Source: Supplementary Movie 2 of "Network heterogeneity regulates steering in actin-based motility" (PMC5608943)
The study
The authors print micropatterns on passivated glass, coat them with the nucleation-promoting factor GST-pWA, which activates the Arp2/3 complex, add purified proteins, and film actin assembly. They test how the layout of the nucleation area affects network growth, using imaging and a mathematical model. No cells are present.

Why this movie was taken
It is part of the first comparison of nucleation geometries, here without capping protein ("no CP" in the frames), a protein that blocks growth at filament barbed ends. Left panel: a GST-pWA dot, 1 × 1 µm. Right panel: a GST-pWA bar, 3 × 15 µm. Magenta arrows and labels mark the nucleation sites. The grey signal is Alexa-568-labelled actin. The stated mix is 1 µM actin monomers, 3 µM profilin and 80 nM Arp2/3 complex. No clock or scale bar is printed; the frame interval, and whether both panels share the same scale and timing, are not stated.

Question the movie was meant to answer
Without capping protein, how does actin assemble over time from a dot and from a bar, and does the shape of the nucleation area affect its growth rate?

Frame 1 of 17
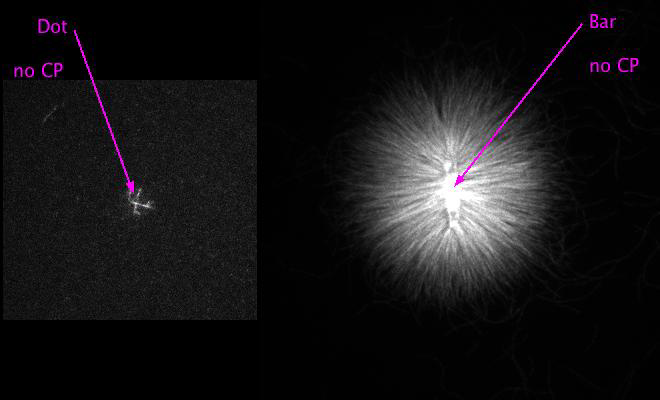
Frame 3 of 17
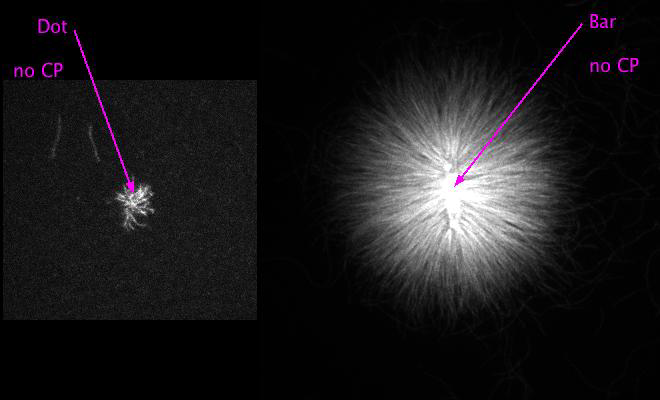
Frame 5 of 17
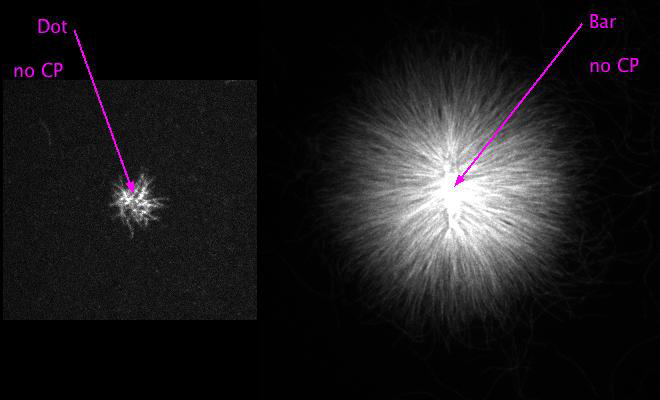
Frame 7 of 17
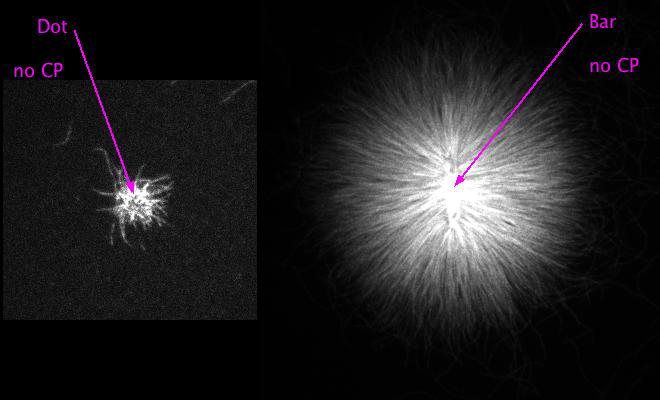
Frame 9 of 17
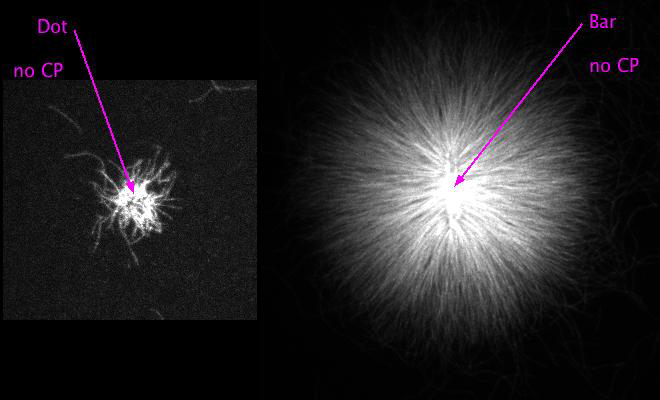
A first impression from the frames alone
Bar ends appear to change from bright nodes to small dark pockets while the middle of the core stays saturated. Seen: in frames 1 to about 3 the core has a separate bright node near its upper end and a bright tapering tail at its lower end. From about frame 10 small dark spots persist at or right beside these places (below the core in frames 10-17, above it most clearly in frame 17), although the surrounding core has widened and brightened. Established: without disassembly factors these filaments should turn over slowly, so signal at the pattern should not fall through rapid turnover. Inference: the oldest actin at the bar ends may have bleached without replacement, lifted out of the imaged layer as the network swelled, or stopped being renewed when pWA-bound Arp2/3 or monomer became scarce there. That would mean the nucleation zone shrinks from its ends toward its middle. Saturation and display scaling make the contrast uncertain.

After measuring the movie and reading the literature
Bar ends stay bright; dark spots lie beside them
In one actin aster grown from a printed bar, the two bright end spots never turn dark: the dark pockets are neighbouring gaps that were already dim in the first frames, though a little signal was lost beside each end late on for reasons that could not be tested.

The decisive tests cannot be run: the core is saturated, and there is no labelled activator channel, z-stack or second uncapped-bar movie. What follows concerns one aster with two bar ends; causes are inferred.

An actin aster grows, without capping protein, from a bar coated with an Arp2/3 activator. The first reader saw bright end spots give way to dark pockets and suggested that nucleation retreats to the middle. The spots and pockets are real, but they are different places. None of the two bright spots becomes darker than its surroundings: both read 249 in frame 1 and 252 in frame 17, at the display ceiling. The two pockets lie about 9 pixels to the side, and both were already dim in frame 1 (165 and 159, against 197 and 195 around them).

Their contrast grows, as it does in 16 of 20 persistent dark gaps across the core, two of which are the pockets themselves. Gaps far from the ends reach similar depth. Meanwhile the surroundings fill in and clip, from 754 to about 4,000 saturated pixels. Ordinary gaps between bundles therefore account for most of what is seen. PMC4446331 reported that fibres on such bars are less dense at the corners because they bundle (N=10). Here only two of four corners are dim.

One result goes against a purely static account. Among pixels that never clip, the strongest late fall is at the upper pocket (-34; -21 leaving out the slightly dimmer last frame), and the rim of the lower pocket is in the lowest 0.3% (-19; -15). The median pixel gains about 17. Some actin signal therefore left small patches beside both ends. Sideways bundle movement would do this, but so could local lifting or weaker nucleation; none was tested by tracking.

The source paper comes close to one missing test. In Supplementary Fig. 1a, on one bar in the same mix, new green actin covers most of the bar at 9 minutes, tapering at the lower end, with darker lanes beside it. The authors' depletion model, made for capped networks, gives more monomer at the ends than in the middle, the opposite of end starvation. Three capped movies showed no two-ended shrinkage, one by measurement and two by eye, but they are not matched controls.

Verdict: the stated change from bright node to dark pocket is not real. Bundle gaps with late local movement are most likely (about 80%); nucleation retreating from the ends is unlikely (about 6%) but not excluded. Unsaturated data from several uncapped bars would decide.

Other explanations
1. Nucleation retreating from both ends (about 6%). For: late falls beside both ends; in Supp. Fig. 1a the green core tapers at its lower end. Against: 0 of 2 bright spots darkens; in that figure (one bar, to 9 min) green actin still spans most of the bar; the authors' model, for capped networks, puts the monomer minimum at the bar's middle, with more at the ends (Supp. Fig. 5a,c), the reverse of end starvation. Saturation prevents exclusion.
2. Lifting from the imaged layer or local swelling (about 6%). For: could give local late falls; frame 17 loses some sharpness (12.86 to 11.83). Against: falls remain without frame 17, and sharpness otherwise rises. No z-stack.
3. Bleaching without replacement (about 3%). For: old actin at the base. Against: median never-clipped pixel gains 17 between frames 9-11 and 15-17; bleaching should not pick small patches.
4. Particle or surface defect (about 3%). For: fixed positions. Against: none visible; no transmitted light to test.
5. Overlay or compression artefact (about 2%). For: upper pocket is near the arrow. Against: the lower one is not; masked pixels were excluded.

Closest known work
PMC4446331 (opened) is nearest: pWA bars with bundles growing out perpendicular, corner intensity below average because fibres bundle, N=10. Differs: static density and simulation, no time course. Left as new: only the late local fall beside the ends, in one aster, with unknown cause.
PMC5608943 (source, opened): Supp. Fig. 1a shows continued incorporation on an uncapped bar; two colours, up to 9 min.
PMC8429771 (opened by keyword): free barbed ends sequester the NPF WH2 domain and weaken nucleation; a possible mechanism for decline without CP, no end-to-middle pattern in the passages read.
PMC7148320 (not opened; abstract opening): growth-depletion feedback in actin networks.

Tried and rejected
Drift: <=0.2 px per frame. Whole-core bleaching: most pixels rise. My first count of net falls (0.2%) included clipped pixels; repeated on never-clipped pixels it showed late falls at both pockets, so I lowered my confidence. Frame 17 alone as cause: rejected, falls remain without it. Symmetric corner dimming: 2 of 4 corners only. Axis end-to-middle ratio: not measurable, the middle is clipped throughout. Matching Fig. 1d to the movie: no convincing match by eye. Literature searches gave no closer end-shrinking case among the results shown.

